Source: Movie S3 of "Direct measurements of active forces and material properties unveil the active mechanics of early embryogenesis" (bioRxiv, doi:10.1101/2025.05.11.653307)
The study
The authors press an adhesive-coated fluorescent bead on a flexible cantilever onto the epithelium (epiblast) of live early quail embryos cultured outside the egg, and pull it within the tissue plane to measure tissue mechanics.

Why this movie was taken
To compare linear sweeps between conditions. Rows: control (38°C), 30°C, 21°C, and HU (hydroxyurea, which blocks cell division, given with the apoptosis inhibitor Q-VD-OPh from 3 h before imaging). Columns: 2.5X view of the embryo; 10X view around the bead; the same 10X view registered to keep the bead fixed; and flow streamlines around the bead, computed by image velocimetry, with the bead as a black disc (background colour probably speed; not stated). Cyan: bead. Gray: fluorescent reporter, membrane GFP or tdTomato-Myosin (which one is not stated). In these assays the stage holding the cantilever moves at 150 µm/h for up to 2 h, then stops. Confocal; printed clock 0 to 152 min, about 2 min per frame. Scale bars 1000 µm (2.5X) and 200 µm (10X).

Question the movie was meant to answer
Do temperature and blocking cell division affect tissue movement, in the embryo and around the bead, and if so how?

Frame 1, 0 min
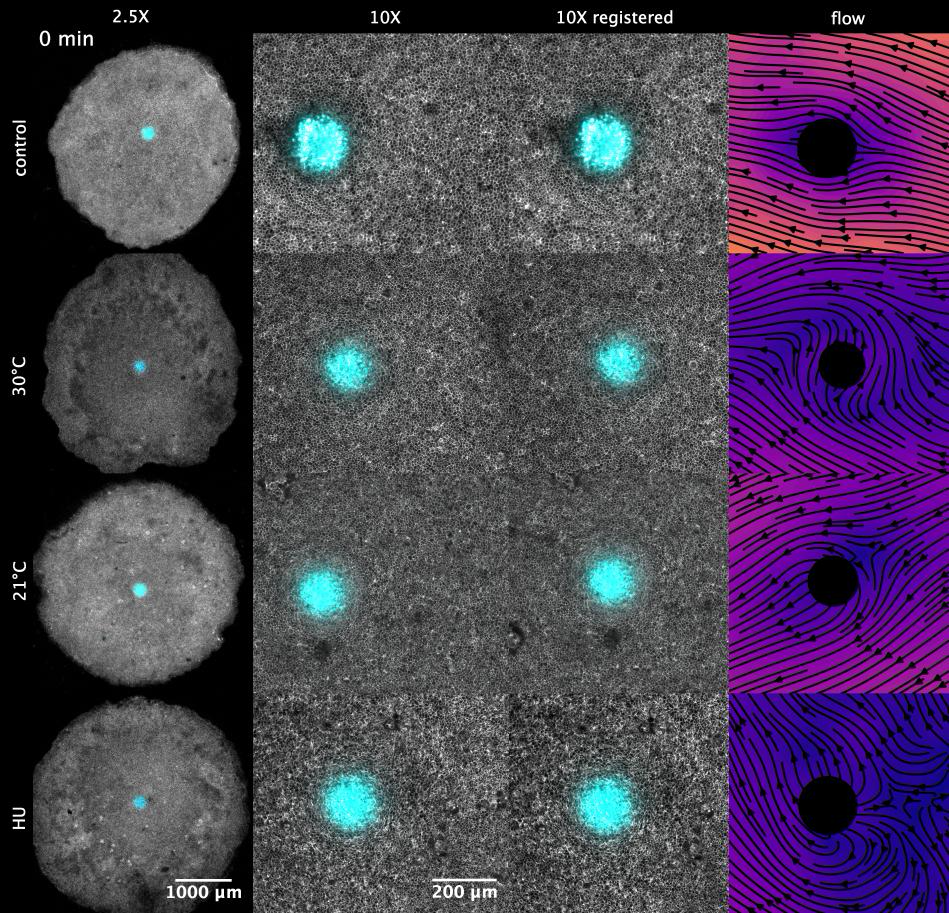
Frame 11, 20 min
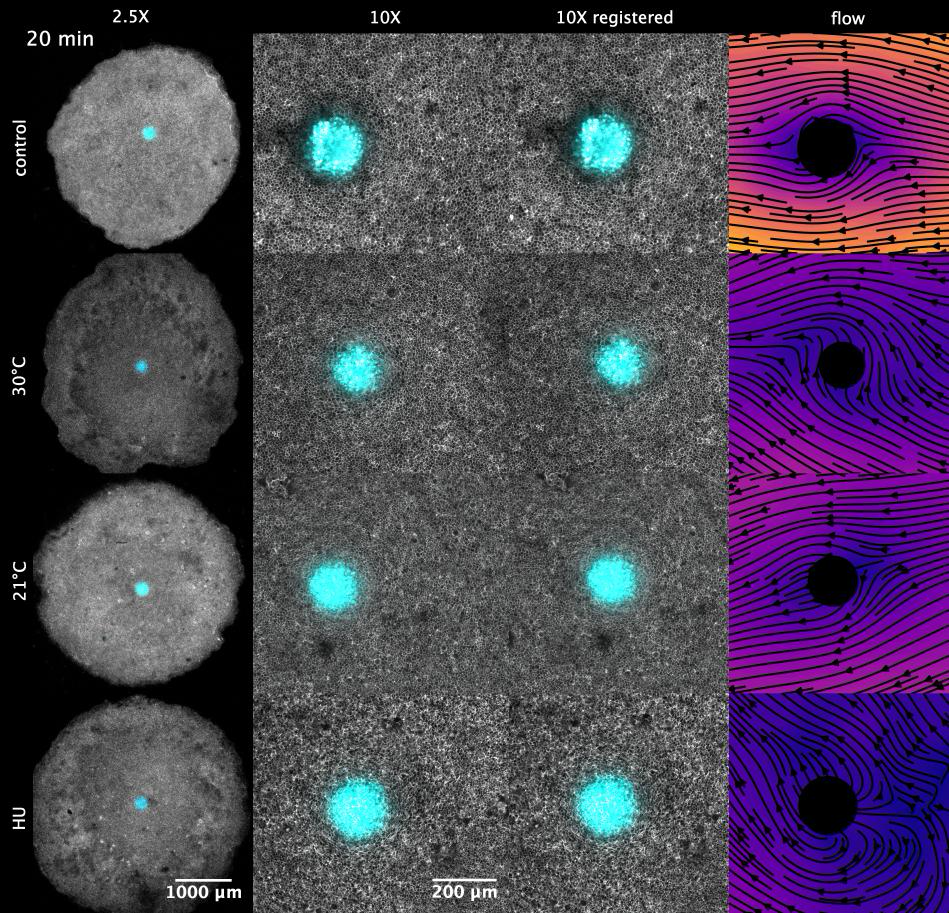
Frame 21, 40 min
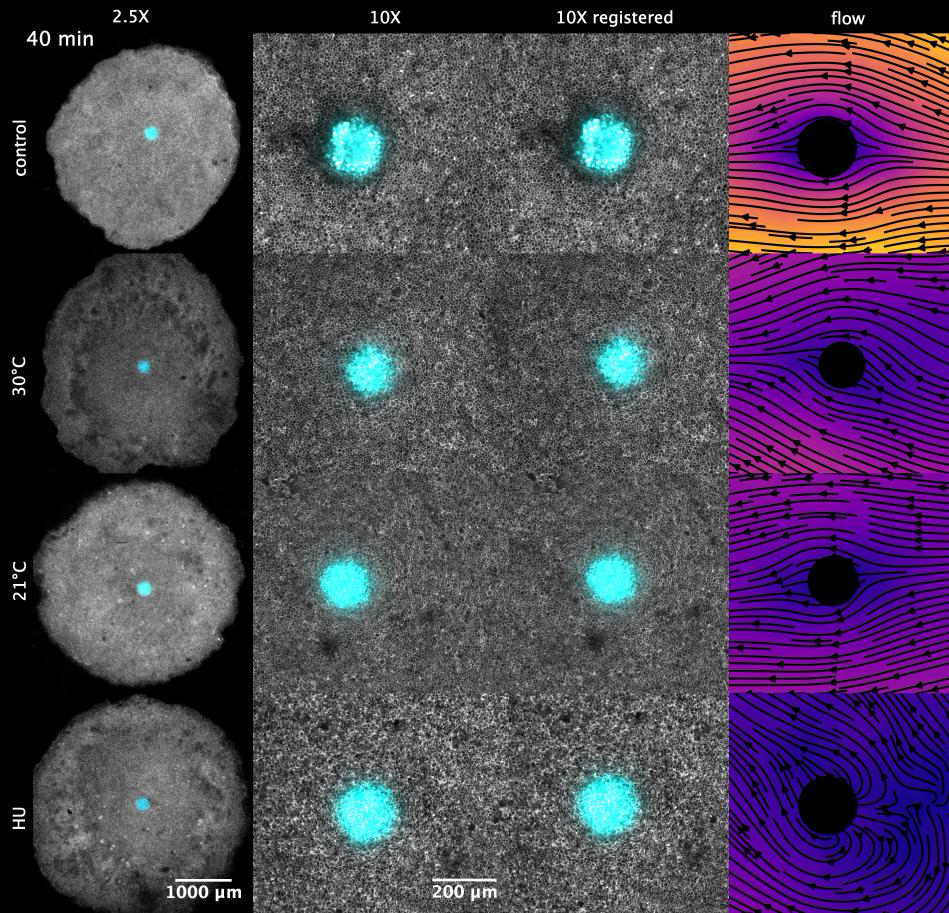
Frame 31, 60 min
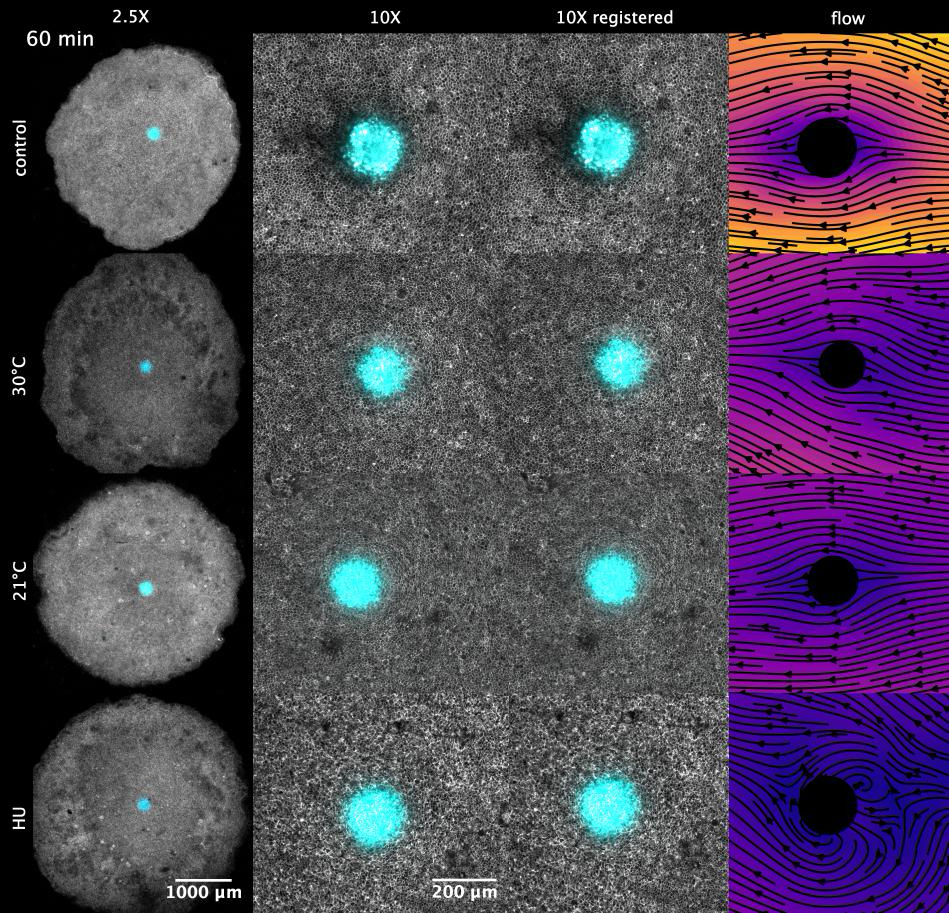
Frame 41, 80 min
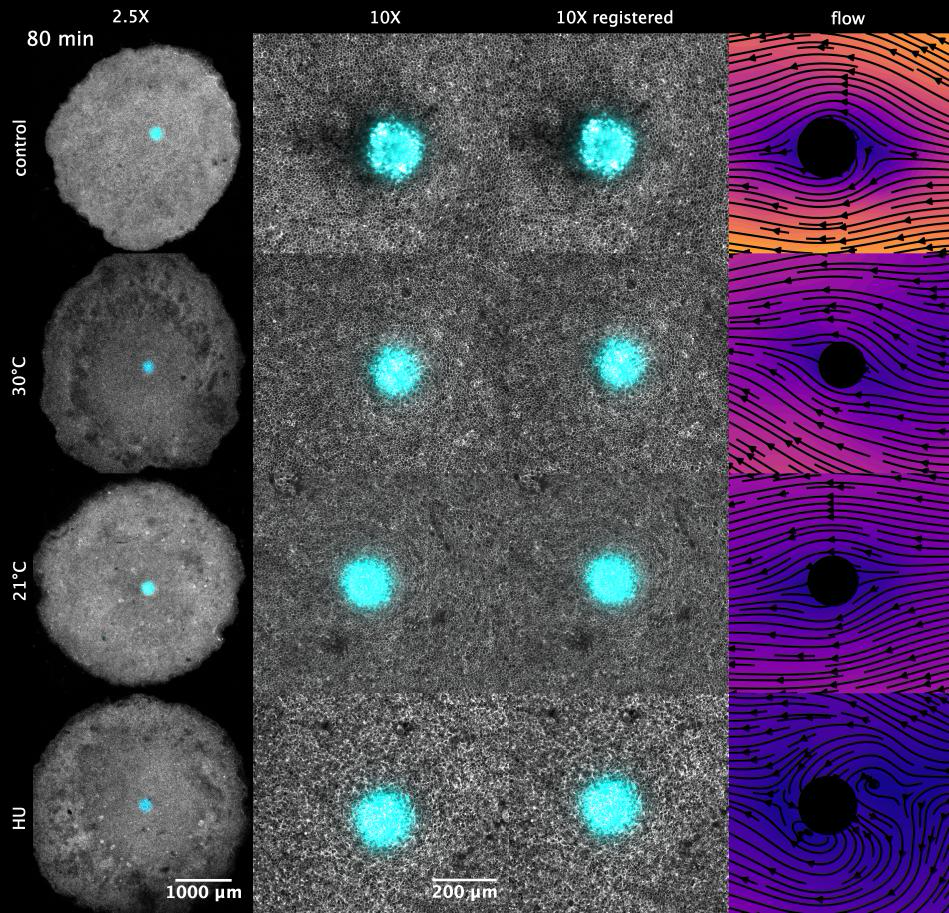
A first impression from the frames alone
Edge spreading and bead-driven yielding show different temperature sensitivity. In the frames, bead travel and relative flow are similar at 30°C and 21°C (about 235 and 225 µm by 120 min). Edge spread, however, falls from about 60 to about 15 µm by 152 min, while 38°C to 30°C costs only about 80 to 60 µm. Inference: outward crawling at the edge may have a threshold-like temperature dependence, while the epiblast interior still deforms under load because an imposed force drives stretching even when active crawling is nearly off. If so, cold would separate active migration from passive tissue mechanics within one embryo. Caveat: there is one embryo per condition, and the 21°C bead still moves at the end, so its elapsed time may not match the printed clock.

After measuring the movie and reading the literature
Cold nearly stops edge spreading, not bead movement
In one quail embryo at 21°C the disc's edge barely spread while a bead pulled through its middle moved as far as in one embryo at 30°C, but bead travel is largely dictated by the motor, and the paper already reports that cold stops embryo movements while the tissue is still stretched.

The early quail embryo is a disc whose rim is known to crawl outward on the vitelline membrane while its central epithelium deforms. The first reader proposed that cooling from 30 to 21°C nearly stops rim spreading but spares bead-driven yielding, perhaps through a temperature threshold for crawling.

What cannot be tested comes first. There is one embryo per condition, no disc without a bead, no force record, and no other movie shows the rim. The 21°C bead never stops, so its recoil and cantilever force are unknown. Cause and mechanism therefore remain inference.

The contrast itself is real in these two embryos. Beads travel 235 and 227 µm by printed 120 min, and move relative to surrounding tissue at about 80 and 70 µm/h. The rim advances 57-80 µm at 30°C and 14 µm at 21°C, measured on opposite pairs so that drift cancels. Synthetic discs enlarged by 12 or 60 µm are read correctly. A uniform clock error does not explain it: at equal bead travel the rim difference is still five- to six-fold.

The other half of the claim fails. Rim spreading does not fall from 38 to 30°C, and the 30°C embryo shows more embryo-wide motion than control. Control panels also disagree on bead speed, and 10X travel exceeds the nominal stage stroke. No temperature law can be drawn.

The best reading is that the readouts differ in kind. The motor moves at a set speed and the bead can lag only by cantilever bending, so similar travel is expected across fairly different tissues. The paper's fits show viscosity rising and elastic modulus falling in the cold; softer stretch can stand in for lost flow, as 21°C cells that stretch without changing neighbours suggest. Against this, the HU bead travelled clearly less under the same nominal drive, so travel is not wholly imposed. Whether the rim motion is crawling is untested here, although opposite motion of interior and periphery in control and 30°C rules out uniform expansion.

The paper already states that movements were virtually arrested at 21°C while the bead stretched the tissue; no figure opened plots rim spreading. In Xenopus, viscoelasticity stayed constant with temperature while movement rates varied threefold. This is a new case of a known kind.

In HU the bead moves least, yet the disc moves outward at all radii. That might separate spreading from division-driven fluidity, but its blurred rim gives 20-57 µm depending on threshold. Replicate, uncropped discs with logged times and stage positions would settle both points.

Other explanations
(1) Embryo stage, attachment or handling: 1 embryo per row; control starts slowly and accelerates; the 30°C embryo moves more than control (rms 86 vs 51 µm), opposite to simple temperature order and to the paper's text. The paper warns that oil can detach the embryo. About 40% that this sets much of the edge difference; it can act together with the main reading.
(2) Wrong 21°C clock: the bead never stops, so elapsed time may be shorter than printed, or the sweep longer than 2 h. A uniform error does not explain the contrast (5-6 fold at equal bead travel), but it leaves speeds and force at 21°C uncertain. About 5% as full cause.
(3) Threshold, brightness or pixel artefact: below 5% for 30 vs 21°C. The 30°C rim does broaden (45 to 64 µm between contours), so its advance is 57 to 80 µm by threshold; 21°C does not (50 to 50). Not excluded for HU.
(4) A threshold-like temperature law for edge crawling: with 3 temperatures, 1 embryo each, a doubtful control row and no fall from 38 to 30°C, it cannot be told from embryo variation. About 15%.
(5) Edge advance as passive result of uniform interior expansion: in 2 of 2 embryos (control, 30°C) the interior moves inward (-17, -41 µm at r about 1000 µm) while the periphery moves outward (47, 37 µm at 1590 µm). This excludes uniform expansion there, but not stretching of the outer ring alone. About 10%.

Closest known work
Nearest: PMC4002435 (passages read). Xenopus gastrulae: viscoelasticity and peak contractile tension do not change with temperature while force-generation and movement rates vary threefold, and gastrulation movements differ in temperature dependence. Same: movement rates and passive mechanics separate with temperature. Differs: frog, 16-26°C, aspiration, no edge crawling. Left as new: a 30-versus-21°C edge measurement in two quail embryos beside a bead pull.
PMC9490332 (passages read): chick edge cells crawl on the vitelline membrane (200-550 µm/h over four days) and do not proliferate. Gives the likely mechanism, and predicts that spreading need not depend on division at the rim; no temperature test in the passages read.
PMC11424473 (passages read): quail epiboly by edge migration puts tension on the disc; cooling for 1 h at room temperature is used to favour edge attachment. No temperature series in the passages read.
PMC9033001 (passages read): chick blastoderms stored at 12 or 18°C, cell cycle; no edge mechanics.
PMC10241863 (abstract only): relaxing the vitelline membrane impairs expansion.
PMC12394406 (abstract only): temperature scaling of early cell cycles; no avian tissue.

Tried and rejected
HU edge by half-maximum: unstable; low thresholds gave about 60 µm, but opposite pairs show that this shrinks to 20 µm at a higher threshold as the rim blurs, so the HU edge is not relied on. Frozen or repeated frames: none found. Brightness drift: under 8%, little effect. 10X cell spacing as a check on control magnification: uninformative. First 2.5X tracker (template matching) agreed in sign for control, 30°C and HU but at 21°C gave mixed signs near the centre (-9 to +17 µm), where dense flow gives 5-12 µm; dense flow recovers a synthetic 3% dilation. Arrhenius or threshold fit: not attempted, the control row has conflicting panels. Speed per unit force: cannot be computed, the 21°C stage position is unknown.

